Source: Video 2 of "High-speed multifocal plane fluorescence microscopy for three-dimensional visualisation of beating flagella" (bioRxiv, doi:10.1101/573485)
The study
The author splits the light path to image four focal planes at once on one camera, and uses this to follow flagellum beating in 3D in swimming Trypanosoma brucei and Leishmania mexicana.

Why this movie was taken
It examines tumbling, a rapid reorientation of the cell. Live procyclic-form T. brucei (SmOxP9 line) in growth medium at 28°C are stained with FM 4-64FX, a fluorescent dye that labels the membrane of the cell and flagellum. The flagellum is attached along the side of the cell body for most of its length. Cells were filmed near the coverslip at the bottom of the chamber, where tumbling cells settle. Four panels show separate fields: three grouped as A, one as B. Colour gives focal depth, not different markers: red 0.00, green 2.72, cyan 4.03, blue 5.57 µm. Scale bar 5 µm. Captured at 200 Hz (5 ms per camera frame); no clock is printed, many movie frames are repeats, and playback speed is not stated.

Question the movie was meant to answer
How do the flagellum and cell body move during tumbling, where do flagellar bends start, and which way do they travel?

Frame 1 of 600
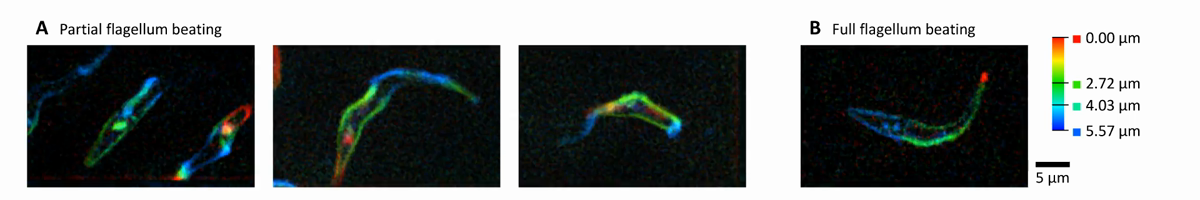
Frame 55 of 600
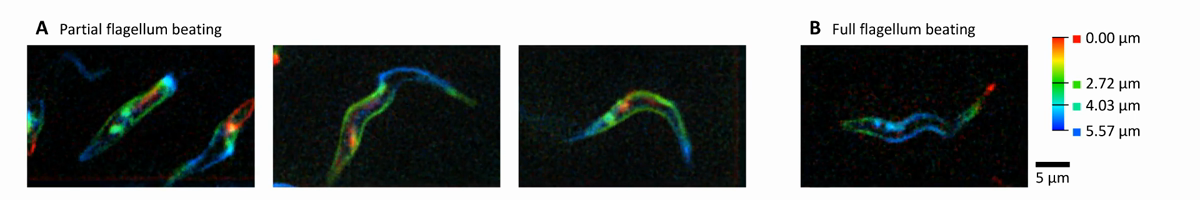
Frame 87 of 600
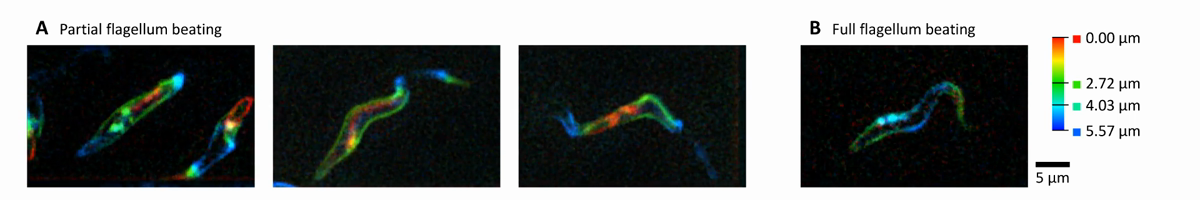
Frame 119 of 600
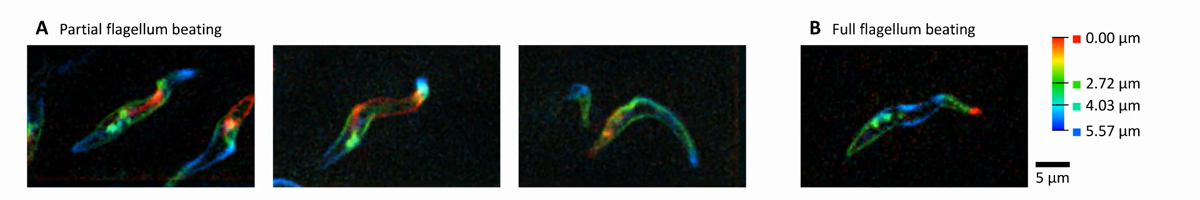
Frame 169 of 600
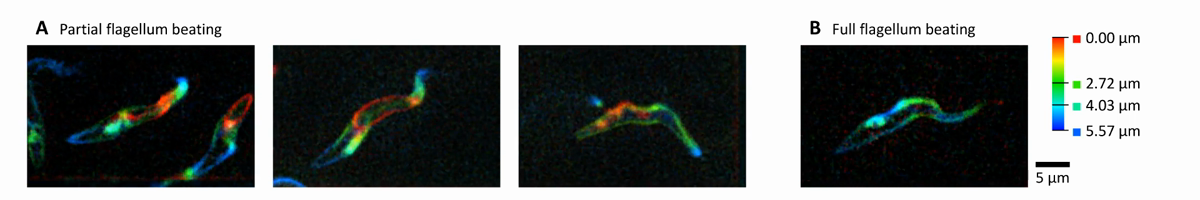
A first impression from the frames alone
The 'static' first cell appears to roll slowly about its long axis by roughly half a turn. Seen: the thick bright strand continuous with the beating flagellum lies on one body edge at about 2.7-5.6 µm (frames 1-35). A 0 µm strand then runs over the middle of the body (52-137). From about 206 the strand follows the opposite edge, first at 0 µm and later near 2.7 µm (411 on). The far-plane signal inside the body disappears and later returns. Inference: the body rolls one way many times more slowly than the beat. The notes call the attached part nearly static and mention roll only as a possibility. A slow roll during base-to-tip beating would make tumbling a 3D rotation, and it would be produced by the distal part of the flagellum alone.

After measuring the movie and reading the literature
Tumbling trypanosomes slowly roll as well as turn
While the outer part of its flagellum beats seven to eight times a second, a tumbling parasite's body slowly rolls one way, carrying the attached, nearly still part of the flagellum from one side across the front to the other, and the two similar cells filmed also swap sides.

Not tested here: which face the flagellum is attached to (no attachment marker), handedness (depth sign unknown), a forward-swimming control, and cause.

In tumbling procyclic trypanosomes the author describes a reversed beat in the distal half of the flagellum while the proximal half stays locked. The first reader suggested that cell A1, apparently static behind that beat, slowly rolls. It does.

In cross-section the flagellum is a bright near-plane strand that moves from the upper side of the body at frames 40-100 to the lower edge by about frame 220, while both body outlines stay in place. Colour in a compressed movie can mislead, so I repeated this in the raw focal planes of Video 1, which show the same cell: the strand crosses there too, at about 87 degrees per second. The directly measured arc is about 120 degrees against the in-focus edges, but only about 55 against the outer outline; half a turn is inferred from the brighter edge swapping sides. The exit spot of the flagellum also goes from deep to shallow more than the adjacent patch.

Focus change alone does not move a strand between fixed edges, and a neighbour's tip kept its colour during the crossing. Some depth shift and pitching occur, and they better explain the vanishing far-plane signal.

Measured the same way, with A1 as positive control, the brighter edge swaps from upper to lower in 3 of 3 partial beaters. That fits roll in A2 and A3 but does not prove it: the route in A2 is unresolved, the red strand in A3 is not a clean single crossing, and neither has raw planes. The full beater B swaps sides by eye only.

The body wobbles at 7-8 Hz, so the roll spans many beats. At about 1.5 rad/s it is roughly seven times slower than the 11 rad/s of forward-swimming procyclics. That the distal beat alone drives it is inference; coverslip and neighbour contact were not excluded.

The preprint says only that beating of the curved cell 'leads to rotation'; Fig 2A begins after the crossing and Fig S1 is calibration. The journal text describes long-axis rotation only for forward swimmers, plus a simulated circling tumbler. Long-axis rotation with a base-to-tip beat is known in bloodstream forms swimming backwards and in simulation. What remains new is modest: slow roll during procyclic tumbling with a locked proximal flagellum, well measured in one cell.

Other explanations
1. Near body membrane changing focus (0.05). Predicts a strand fixed at mid-body; it instead crosses sideways and joins the beating flagellum, beside two dim edges in raw plane 0. A marker test was not possible.
2. Depth drift or pitching only (0.05). Present in part, but does not move a strand between fixed edges. The neighbouring cell's tip stayed mainly red until about f410, green rising from about f330, so no stage drift during the crossing.
3. Flagellum sliding or bending across a body that does not roll (0.02). Needs detachment; the exit spot changes depth as well.
4. Compression or display. True of the sudden blue jump near f527 (raw plane 3 is smooth), not of the strand.
For A2 and A3, a bend reversal with uneven staining could also swap the brighter edge (about 0.3); no raw planes exist for them.

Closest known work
Nearest: PMC3499580 (opened). Bloodstream forms beating base-to-tip swim backwards and rotate counter-clockwise, reversing the forward rotation. Same: roll with a reversed beat. Left as new: procyclic cells, tumbling, locked proximal flagellum, and a slow rate in one cell.
PMC4288712 (opened): simulated reversed beat gives backward swimming and long-axis rotation; simulated tumbling from two opposed waves.
PMC5308837 (opened): forward procyclics rotate at 11.0±3.0 rad/s; A1 about 1.5 rad/s. No tumbling roll in the passages read.
PMC6759355 (opened): T. carassii whip-like turn with a 180 degree body rotation.
PMC5570225 (opened): metacyclics tumble; procyclics rotate when swimming.
PMC6737910 (opened): journal version of the source.

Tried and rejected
- Registering raw planes by shared content failed for plane 0; replaced by matching each plane to its own colour.
- An automatic body tracker did not recover the known A1 crossing (its positive control) and crashed on B; its numbers are discarded. The hand-placed version with automatic outline did recover A1.
- The far-plane signal as separate evidence: rejected. It returns when edges sharpen in plane 2, so a depth shift explains it; the abrupt colour change is partly compression.
- Plane-0 strand position before f50 and after about f400: too weak to use.
- A2: two red edges at f130-290, so the crossing route is unresolved. A3: red offset reads negative (-0.4 to -0.6) at f160-280, +0.02 to +0.32 at f310-340, then -0.14 at f400, so not a clean single crossing by that measure.
- Handedness: not assigned; depth sign unknown.

